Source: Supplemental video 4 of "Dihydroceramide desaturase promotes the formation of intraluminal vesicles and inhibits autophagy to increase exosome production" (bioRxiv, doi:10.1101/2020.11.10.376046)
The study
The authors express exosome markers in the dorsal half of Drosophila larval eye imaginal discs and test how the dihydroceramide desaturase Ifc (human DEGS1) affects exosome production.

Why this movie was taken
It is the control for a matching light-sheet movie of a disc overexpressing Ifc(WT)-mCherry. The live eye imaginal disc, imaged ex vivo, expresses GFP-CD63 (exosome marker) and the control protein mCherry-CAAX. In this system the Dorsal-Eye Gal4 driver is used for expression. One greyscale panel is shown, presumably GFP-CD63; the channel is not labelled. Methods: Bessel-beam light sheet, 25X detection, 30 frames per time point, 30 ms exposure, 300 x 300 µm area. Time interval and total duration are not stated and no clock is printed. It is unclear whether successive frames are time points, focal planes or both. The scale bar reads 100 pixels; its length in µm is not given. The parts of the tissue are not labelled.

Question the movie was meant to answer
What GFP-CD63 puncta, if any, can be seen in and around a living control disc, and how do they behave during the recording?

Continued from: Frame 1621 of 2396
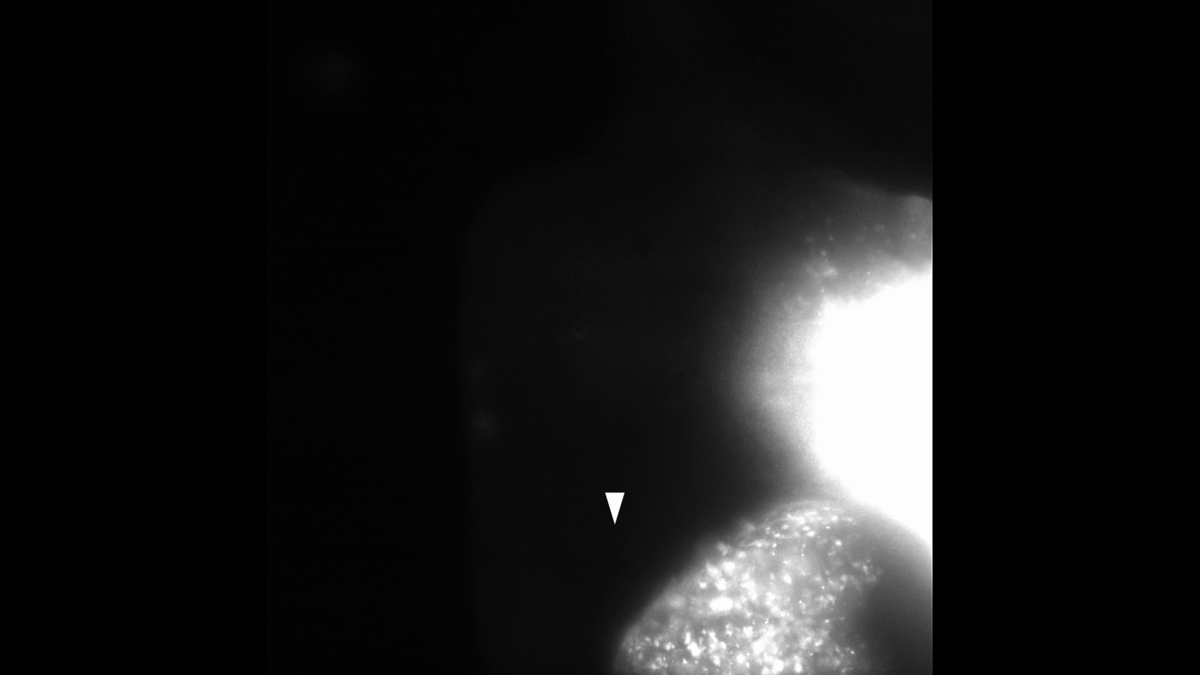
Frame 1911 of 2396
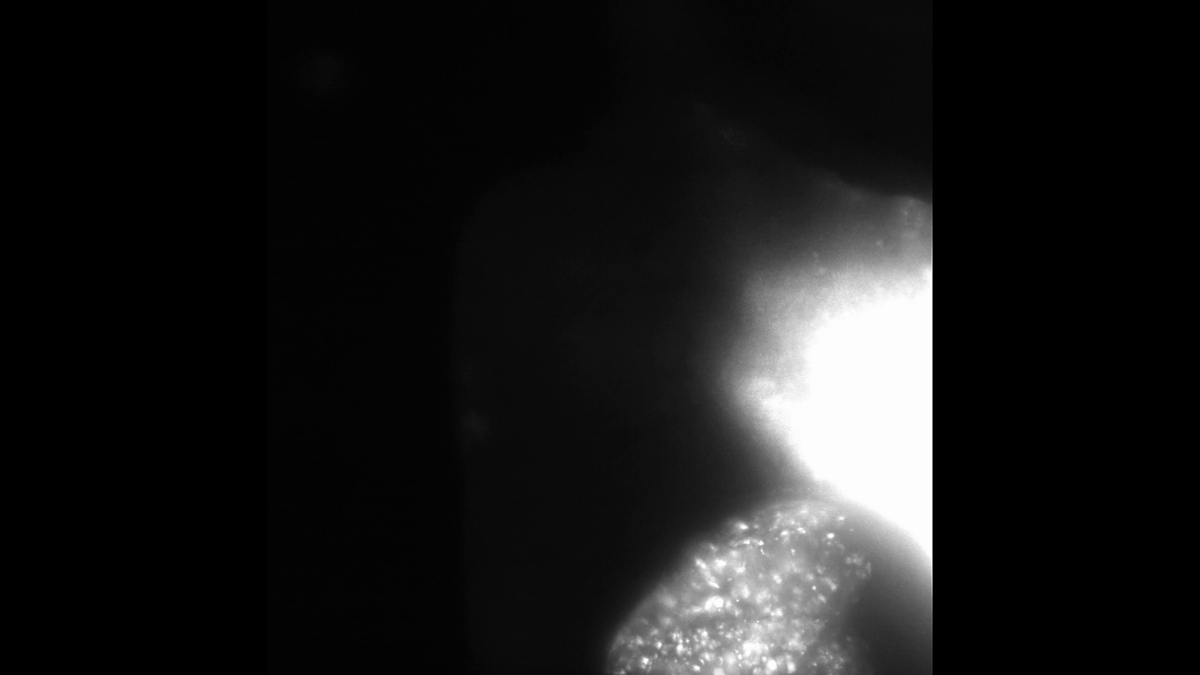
The control disc's lower lobe still holds its CD63-rich bodies while the haze between them thins gradually. Bodies along its outer margin and inside become more distinct, and the larger ones keep their relative places, as expected for endosomes, multivesicular bodies or lysosomes retained in cells. None crosses the margin. The arrowhead disappears early without a resolvable body at its tip, so the possible free particle remains unconfirmed.

The main block changes little until late, when its tip pushes outward and sharpens beyond the shared drift of lobe and far-edge patches. Glare then swallows much of the upper cluster, the faint central spot fades, and a thin border emerges beyond the upper margin. Advance with fading has occurred before, so a different depth through the fold again fits best, though tissue deformation could contribute. The cluster's loss is therefore not evidence of secretion or degradation. Bleaching may help thin the lobe's haze, but cannot explain the block's advance.

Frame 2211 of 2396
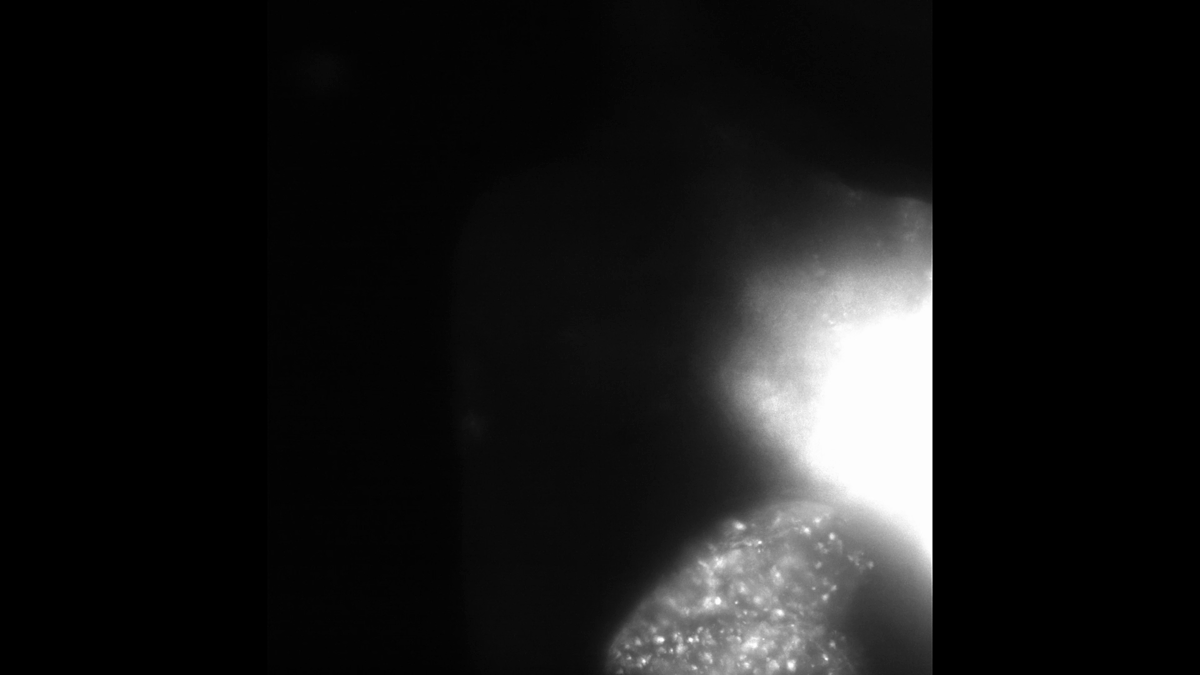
The control disc's lower lobe still keeps its CD63-rich bodies in place, which fits endosomes, multivesicular bodies or lysosomes retained in cells rather than compartments emptying outward. A prominent body on the outer margin persists throughout. Along the inner margin, a group of small bodies separates and partly blurs again without visibly spreading. Deeper in the lobe, some bright patches shrink to compact spots while others dim into haze; fusion or fission cannot be told from overlapping bodies passing through focus.

In the main block, the saturated core briefly pushes farther outward, continuing its recent advance and outrunning the small shared drift of the lobe. It then withdraws well past its starting position, while the tip's outer contour ends almost where it began and small bodies emerge at the core's upper edge. Loss of glare in both block and lobe makes bleaching a stronger contributor here, but it cannot push the core outward or resolve blurred bodies, so depth is probably changing too.

The arrowhead does not return, and no body can be followed from either margin into the dim region.

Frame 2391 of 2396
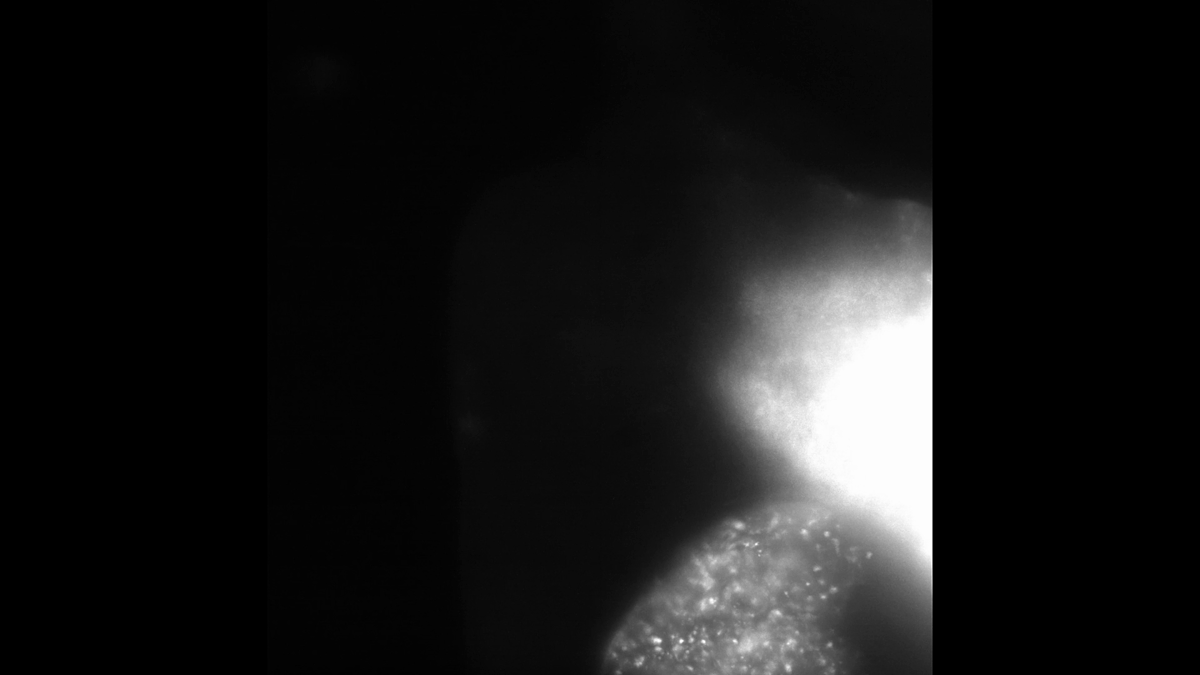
The control disc ends the recording with its visible CD63 still held in or against the expressing tissue, and no body can be followed from the lobe's outer margin into the dim region. The larger lobe bodies mostly keep their relative places while many dim or shrink gradually, including the bright interior ones. Endosomes, multivesicular bodies or lysosomes retained in cells would behave this way. Near the lobe's top, small neighbouring spots change their arrangement, perhaps short-range endosome movement, but bodies entering and leaving focus would look the same.

In the main block, the saturated core pulls back along its upper side while the tip barely changes, and the small bodies recently exposed there blur. Bleaching probably contributes to the dimming, with slight drift or a depth change added.

Across the recording, the control shows abundant, mostly stationary CD63 bodies and no traceable export. The two specks the authors marked each appeared in a single image and cannot be tied to the tissue; unresolved exosomes remain outside that conclusion.

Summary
CD63 cycles between the plasma membrane and endosomes and enters vesicles budding inside multivesicular bodies. These bodies can fuse with lysosomes for degradation or with the plasma membrane to release exosomes. This control disc shows abundant retained CD63 but no traceable release.

The file holds 240 distinct images, each shown for about ten frames. At frame 1, GFP-CD63, presumably the channel shown, saturates the expressing tissue except for puncta at its margins. The lobe's glare then recedes steadily: compact bodies line its margins by frame 846, appear in its interior by frame 1021 and fill most of it by frame 1621. They are probably existing endosomes, multivesicular bodies or lysosomes, exposed by bleaching and changing depth. Lobe, upper cluster and far-edge patches repeatedly rock to and fro together, reversing near frames 309, 669, 789, 1089 and 1240. The main block's edge follows in the same sense but farther, fitting focal change through a fold, though tissue deformation may contribute. Arrowheads appear near the lobe margin (about 1157–1377) and farther out over the dim region (about 1449–1677). By frame 2391 many lobe bodies are dimmer, but the larger ones mostly keep their places. Elapsed times are unavailable.

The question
The movie answers partly. Many GFP-CD63 bodies lie in or against the control tissue, at the margins in frame 1 and throughout the lobe in frames 1021–2391. The larger ones mostly stay in place; small rearrangements could be endosome movement or focal change. In the dim region, a group of faint spots is present from frame 1; they fade overall, and some sharpen and blur with focus. None can be followed out of the expressing tissue. Each arrowhead marks a speck present in one image only, near frames 1197 and 1497. Similar unmarked specks occur elsewhere, including outside the disc outline, so detector hits are as plausible as fast free particles. In the authors' spinning-disc Ifc movie, by contrast, a marked free body lasts through about nine successive images; the marked speck in their spinning-disc control lasts one. Low export is plausible; zero export is not shown, and Ifc's effect needs the matching light-sheet movie.

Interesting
1. The lobe is packed with discrete bodies, whereas the main block's unsaturated edge looks mostly diffuse (frame 2391). The two may be different cell layers or cell states that distribute CD63 differently. Confidence is low, because blur and saturation could produce this. Membrane, Rab7 and lysosome markers in low-exposure stacks would test it.

2. The larger lobe bodies stay in place over hundreds of frames and vary in apparent size. They may be tethered or mature multivesicular bodies or lysosomes. I am moderately sure of their stability, since many bodies cannot be followed continuously through focus, and not of their identity. Fixed-plane tracking, LysoTracker and electron microscopy could identify them; microtubule disruption could test whether transport contributes to the small rearrangements.

3. Faint spots and streaked far-edge patches lie away from the bright tissue from frame 1. They could be CD63 transferred before recording, weakly expressing cells or autofluorescence. Confidence in transfer is low. Driver-only discs, a lineage marker for expressing cells and blocked secretion would separate these.

